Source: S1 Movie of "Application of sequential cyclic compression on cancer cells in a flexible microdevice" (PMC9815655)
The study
The authors culture SKOV-3 human ovarian cancer cells in a microfluidic device in which a PDMS micro-piston, hung from a flexible membrane, is pushed down onto the cells by gas pressure and lifted off again.

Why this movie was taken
It records one compression protocol in live, unlabelled cells. Imaging is phase contrast, with no fluorescent marker; cells grow on Matrigel-coated glass. The central square is the micro-piston; cells around it are not compressed and serve as controls. Pressure is raised stepwise from 0 to 15.6 kPa (simulated piston contact pressure), followed by a short cycle with 30 s gradual rise and fall, then 1 h of cycles of 5 min compression and 5 min rest. The inset plots gas pressure (mbar) applied to the device against time (s), not contact pressure on the cells. Recorded at 100 ms per frame; playback speed and any cuts are not stated. Scale bar 100 µm. The movie opens with a title card.

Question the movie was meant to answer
Do cells under the piston change in appearance as pressure is applied and removed, and if so how, when and where?

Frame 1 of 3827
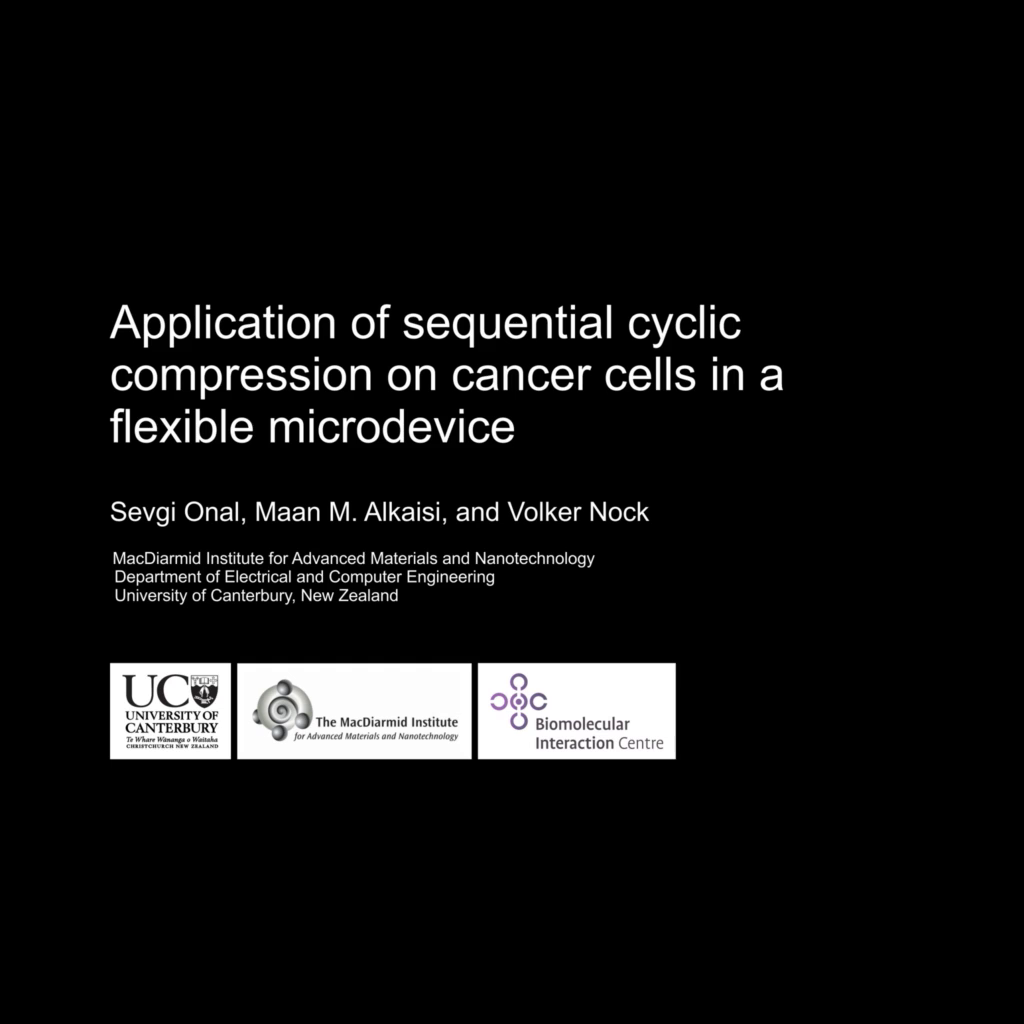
SKOV-3 cells, a human ovarian cancer line, are the system here, grown as an adherent layer on Matrigel-coated glass. Such cells hold on through integrins, which bind laminin and collagen in the Matrigel and connect inside to actin. The actomyosin cortex beneath the membrane, the cytoskeleton, the nucleus and the poorly compressible cytosol together set how a cell resists load. In other cells, fast squeezing is met first by elastic deformation; over seconds to minutes water leaves and the cortex remodels, and if the membrane tears away from the cortex, blebs form or the cell ruptures. Ovarian tumour cells probably meet comparable forces from growth in confined tissue and from fluid and organ movement in the abdomen.

The piston will press cells from above while neighbours outside it stay unloaded, so the comparison separates load from time in culture. Stepwise loading asks how much pressure changes the cells; the 5 min rests ask whether they recover or accumulate damage. Phase contrast reports differences in thickness and refractive index, so flattening should lower cell contrast, though the descending piston could also alter the optics.

The cells' state is still unknown: this frame is only the title card, so it gives no baseline for shape, attachment or viability.

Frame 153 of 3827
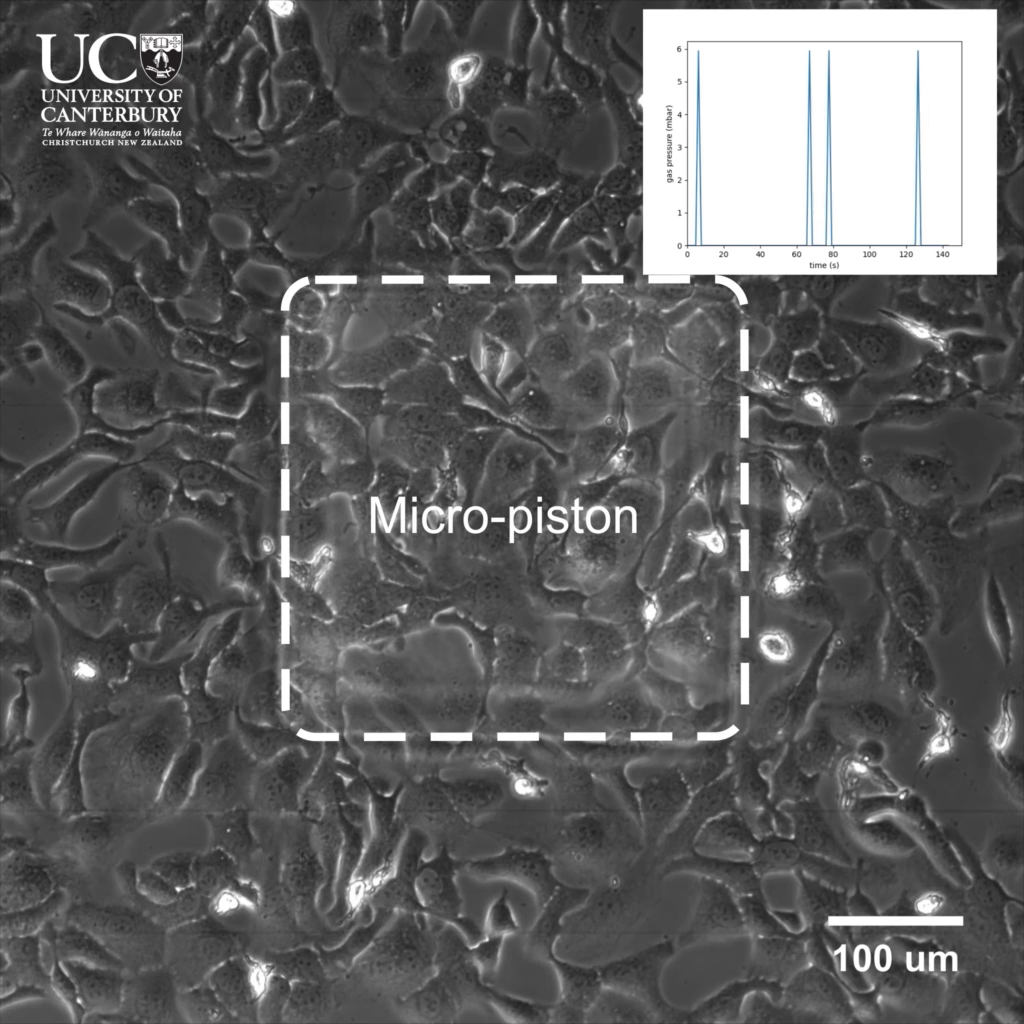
The SKOV-3 cells are at rest, giving the baseline that the title card could not. Gas pressure has stayed near zero for about 140 s, apart from brief 6 mbar blips that are probably regulator noise, under 2% of the roughly 410 mbar peak planned. Most cells are spread, polygonal or spindle-shaped, in a nearly continuous layer with open gaps. Spread shapes imply working integrin adhesions and an actin cytoskeleton under tension, and many cells show intact-looking nuclei with nucleoli.

Cells under the piston share these shapes with their neighbours, so the two groups start out comparable; the slight haze over them probably comes from the piston's optics rather than flattening. A few compact, very refractile cells lie both inside and outside the piston. They are thicker and less spread, perhaps rounding for mitosis, dying or weakly attached, and because controls contain them too, compression is not needed to explain them. Later loss of cell borders or nuclear detail only under the piston would point to load.

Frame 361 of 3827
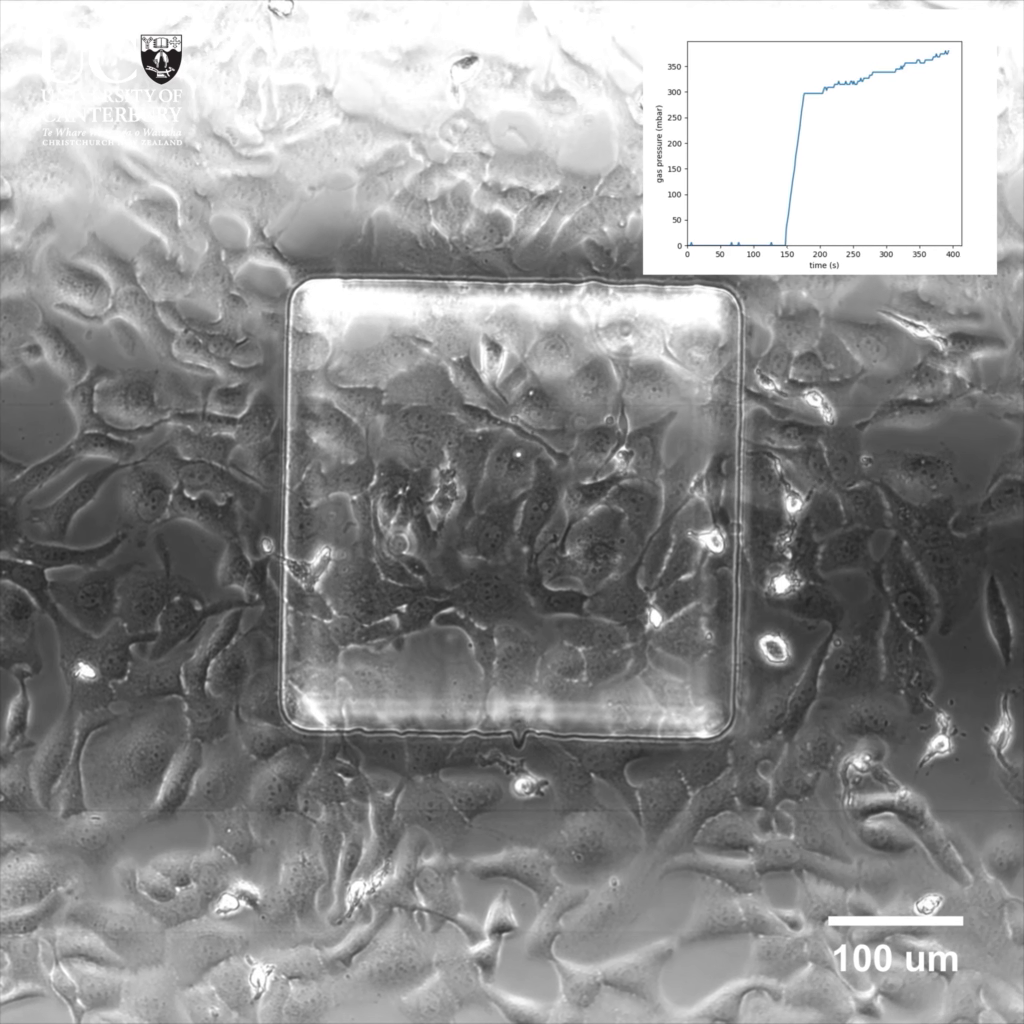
The SKOV-3 cells are being approached, and perhaps first loaded, by the piston, yet they keep their shape and hold on. Gas pressure climbs to about 300 mbar in under 30 s, then creeps upward over the next 3 to 4 min. The inset runs roughly 35 s ahead of the images, since light outside the piston starts to shift only after the plotted rise has ended, so these cells have met nearer 360 mbar than the plotted 380. The piston's rim sharpens at the cell plane, so its face is now close to the cells. Much of this gas pressure probably goes into bending the membrane, so contact pressure may still be low.

Under the piston, cell outlines, gaps and nuclei stay recognisable and in place, with no blebs or rupture visible. The thick, refractile cells, which should meet the piston first, mostly remain bright, arguing against severe flattening. Some spread cells' borders look softer, which could be early elastic flattening of the cortex and cytoplasm. However, unloaded neighbours also change brightness, probably because the bending membrane redirects light, so brightness alone cannot report cell thickness here.

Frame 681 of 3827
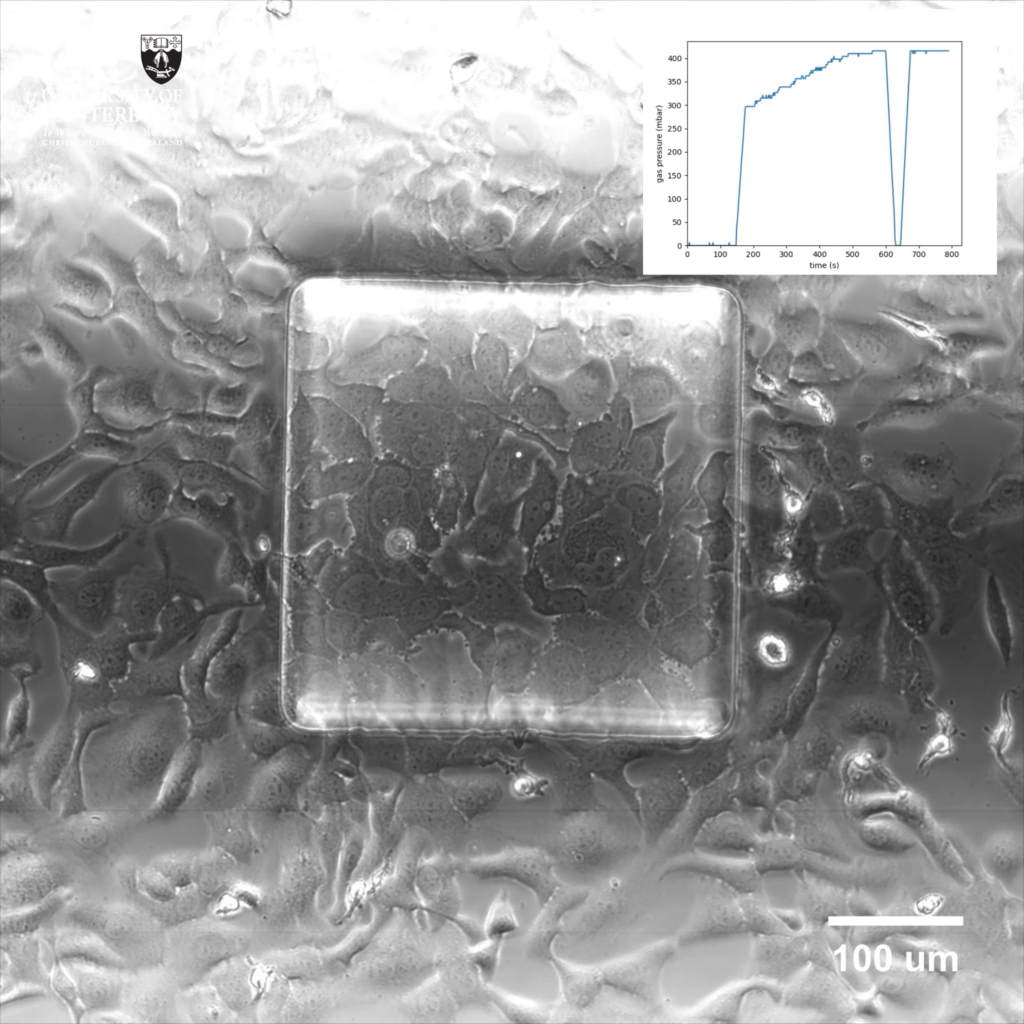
The SKOV-3 cells under the piston are now truly squeezed, and the deformation is largely reversible so far. As gas pressure crept from about 360 to 415 mbar, they yielded in steps: refractile cells near the piston's right side flattened first, the oval cell left of centre lost its rim about a minute later, and after roughly another minute most remaining relief collapsed abruptly, while refractile neighbours outside stayed bright. Tall cells probably met the piston first, and firm contact with the spread layer came only at the last pressure step.

When gas pressure fell to zero over about 30 s and stayed there for roughly 15 s, the cells quickly regained relief and several shone as thick bodies again. An elastic cortex and cytoskeleton, with water returning, probably drives this rebound. On reloading they flattened again and kept flattening at constant pressure, consistent with viscoelastic creep or fluid loss, although the PDMS could also be creeping.

Nuclei and nucleoli remain recognisable, arguing against widespread rupture. Bright beads now line some compressed borders; they may be small blebs or membrane pinched at the margins, but phase contrast cannot tell.

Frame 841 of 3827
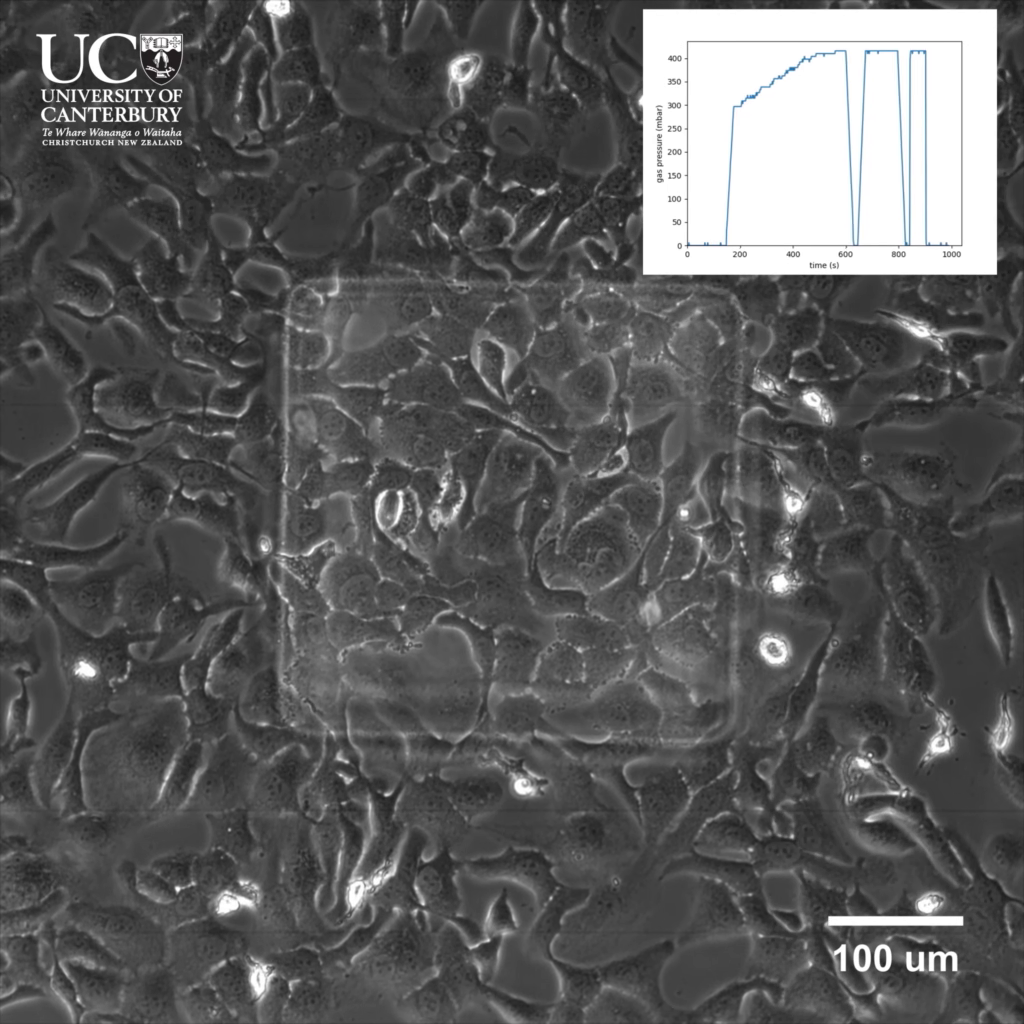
The squeezed cells are springing back again, so their deformation is still largely reversible after a slow release and a faster load cycle. During the gradual fall to zero, most thick cells regained bright rims. When pressure jumped back to about 415 mbar within seconds, they flattened again, and their outlines softened further during the 60 s hold. Elastic compression of the cortex and cytoskeleton probably comes first, followed by slower viscous or fluid-loss creep.

After the abrupt release, the oval cell left of the piston's centre stood up again with a bright rim and ridge, then changed little over the next minute. The ringed round body beside it appears only under load, in the same place each time, so it is more likely a mark on the piston face than a bleb.

Recovery is not complete everywhere. The refractile cell at the piston's right edge, which shone again after the first release, now stays dark, granular and flat through both later releases, suggesting lasting collapse or injury. The oval cell's neighbour stays granular and beaded, possibly from persistent blebs or damage. Beads on some borders outlast the load, so they are not just momentary pinching, but some unloaded cells also have broken bright borders. Nuclei remain visible, and no cell detaches.

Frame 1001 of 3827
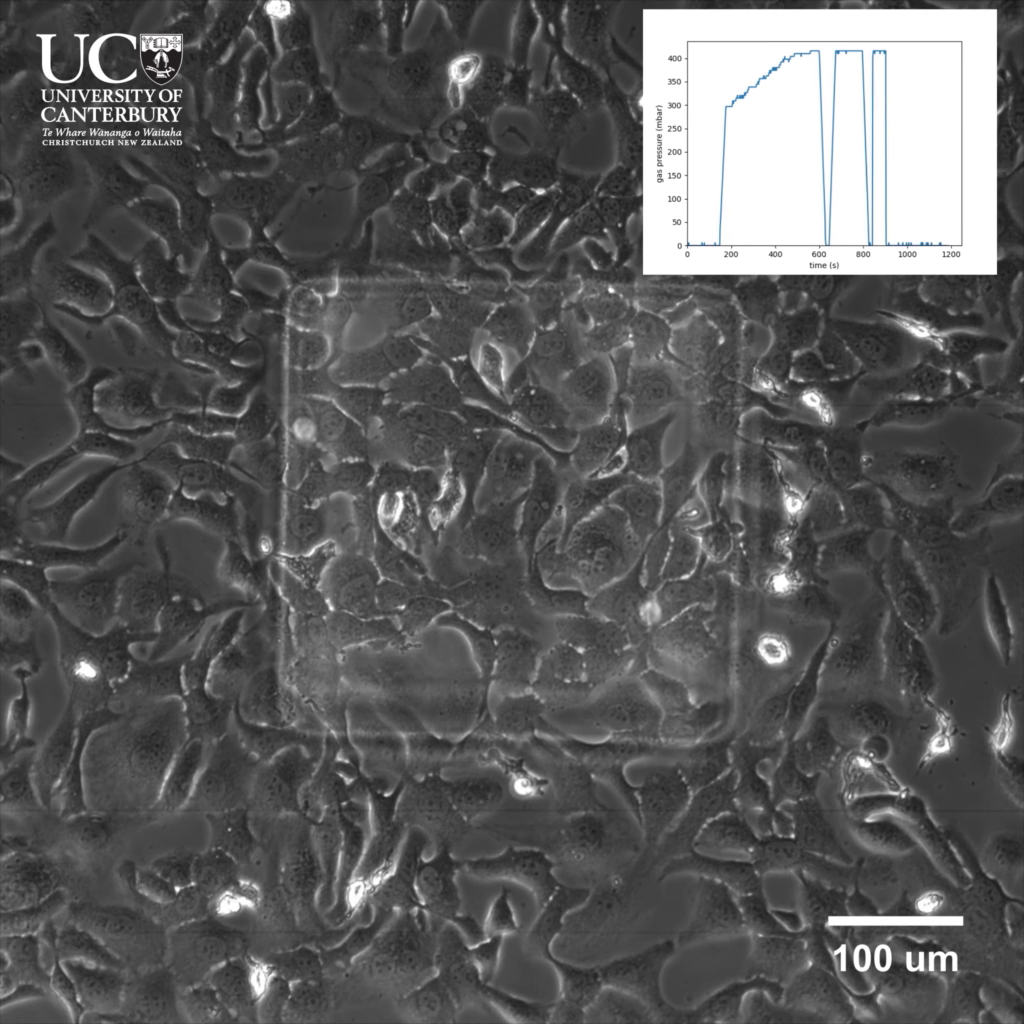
The unloaded SKOV-3 cells are now in a slower phase of recovery. The elastic rebound came within the first moments after release, whereas over these further 200 s or so at zero gas pressure the changes are local and gradual. The large cell right of the piston's centre loses the curved ridges around its nucleus, and its nucleoli stand out more clearly, as if membrane or cytoplasm folded by the load is smoothing out. Fine beads also thin out along several borders in the lower part of the piston. This favours reversible blebs or buckled membrane over permanent damage there, probably with actin reassembling and contracting beneath the membrane.

Recovery is uneven. The oval cell narrows and brightens inside, its granular neighbour stays granular, and the dark, flattened cell at the piston's right edge does not round up again. Near it, a small bright body fades abruptly, leaving a leaf-shaped outline; a retracting bleb, a respreading cell or a drifting fragment could each explain this. Cells outside barely change, so these adjustments follow compression rather than time in culture alone.

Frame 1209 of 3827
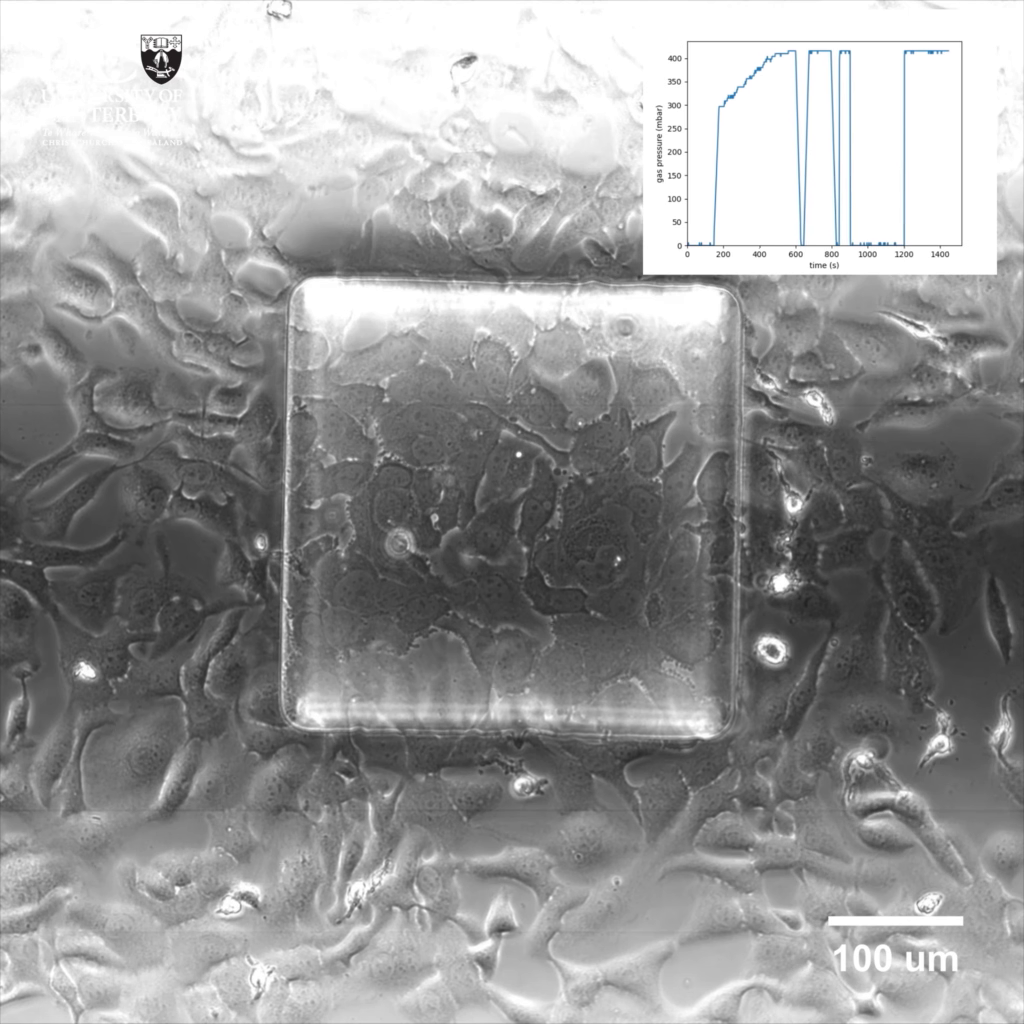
The rested SKOV-3 cells are squeezed again, now in the first long hold of the 5 min cycles, and their recovery did not protect them from flattening. As the piston came down, the oval cell lost its bright rim within about 10 s. The granular neighbour kept its relief much longer and dwindled over 2 to 3 min to a few bright specks within a faint outline, the large cell's ridges faded over a similar time, and beads multiplied along several borders. The inset still leads the images by about 40 s, so the apparent pause between the plotted rise and the collapse is not resistance by the cells.

This two-speed response fits elastic collapse followed by viscous flow and fluid loss. The growing beads suggest membrane gathering into small blebs or folds as cortex attachment is strained, though material squeezed out at cell edges could look similar. Nuclei and nucleoli remain visible in many cells, and unloaded neighbours keep their shapes despite the strong optical shading.

The ringed body beside the oval cell returns in its usual place with load, as a mark on the piston would.

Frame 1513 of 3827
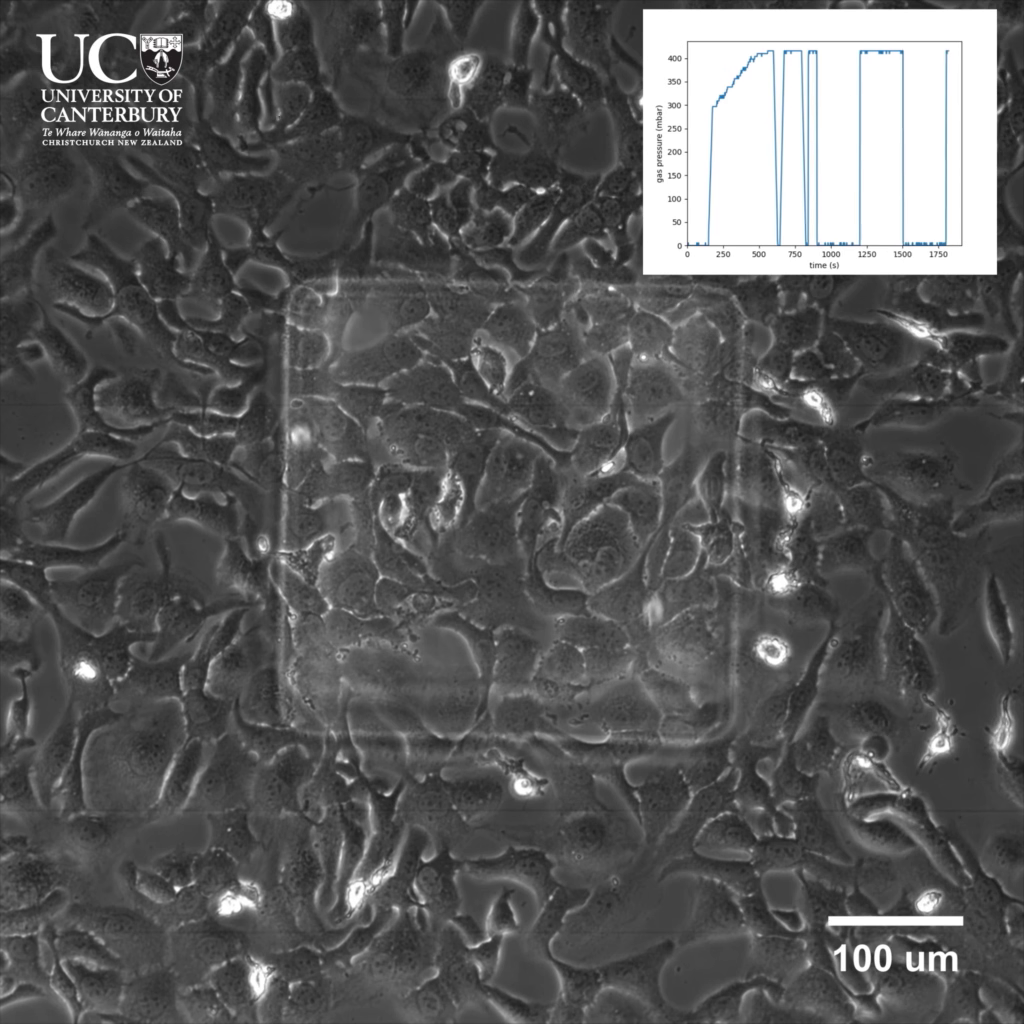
The compressed SKOV-3 cells have recoiled from their first full 5 min squeeze and largely regained their shape, so even long flattening is mostly reversible. After the abrupt drop to zero gas pressure, the oval cell soon stands up again with a bright rim, and its granular neighbour follows within about a minute. This again fits rapid elastic recoil of cortex and cytoskeleton.

Slower remodelling follows locally. A beaded-edged cell in the upper part of the piston narrows over a few minutes while its dark interior pales, perhaps drawing up through actomyosin contraction. A thin cell below the oval one takes the opposite course: smooth before the hold, it turns coarsely granular within about a minute of release and then shrinks around a rounded body, which looks like injury. A small bright body near the centre fades into a granular ring, possibly by respreading, bleb loss or drift.

Some beads and the neighbour's granularity persist, so recovery is not uniform, but phase contrast cannot separate stable blebs from injury. Many nuclei remain visible, and there is no widespread detachment. The inset has just returned to about 415 mbar, yet the cells are still at rest, because the plotted clock runs about 30 s ahead of the images and light outside the piston has not yet shifted.

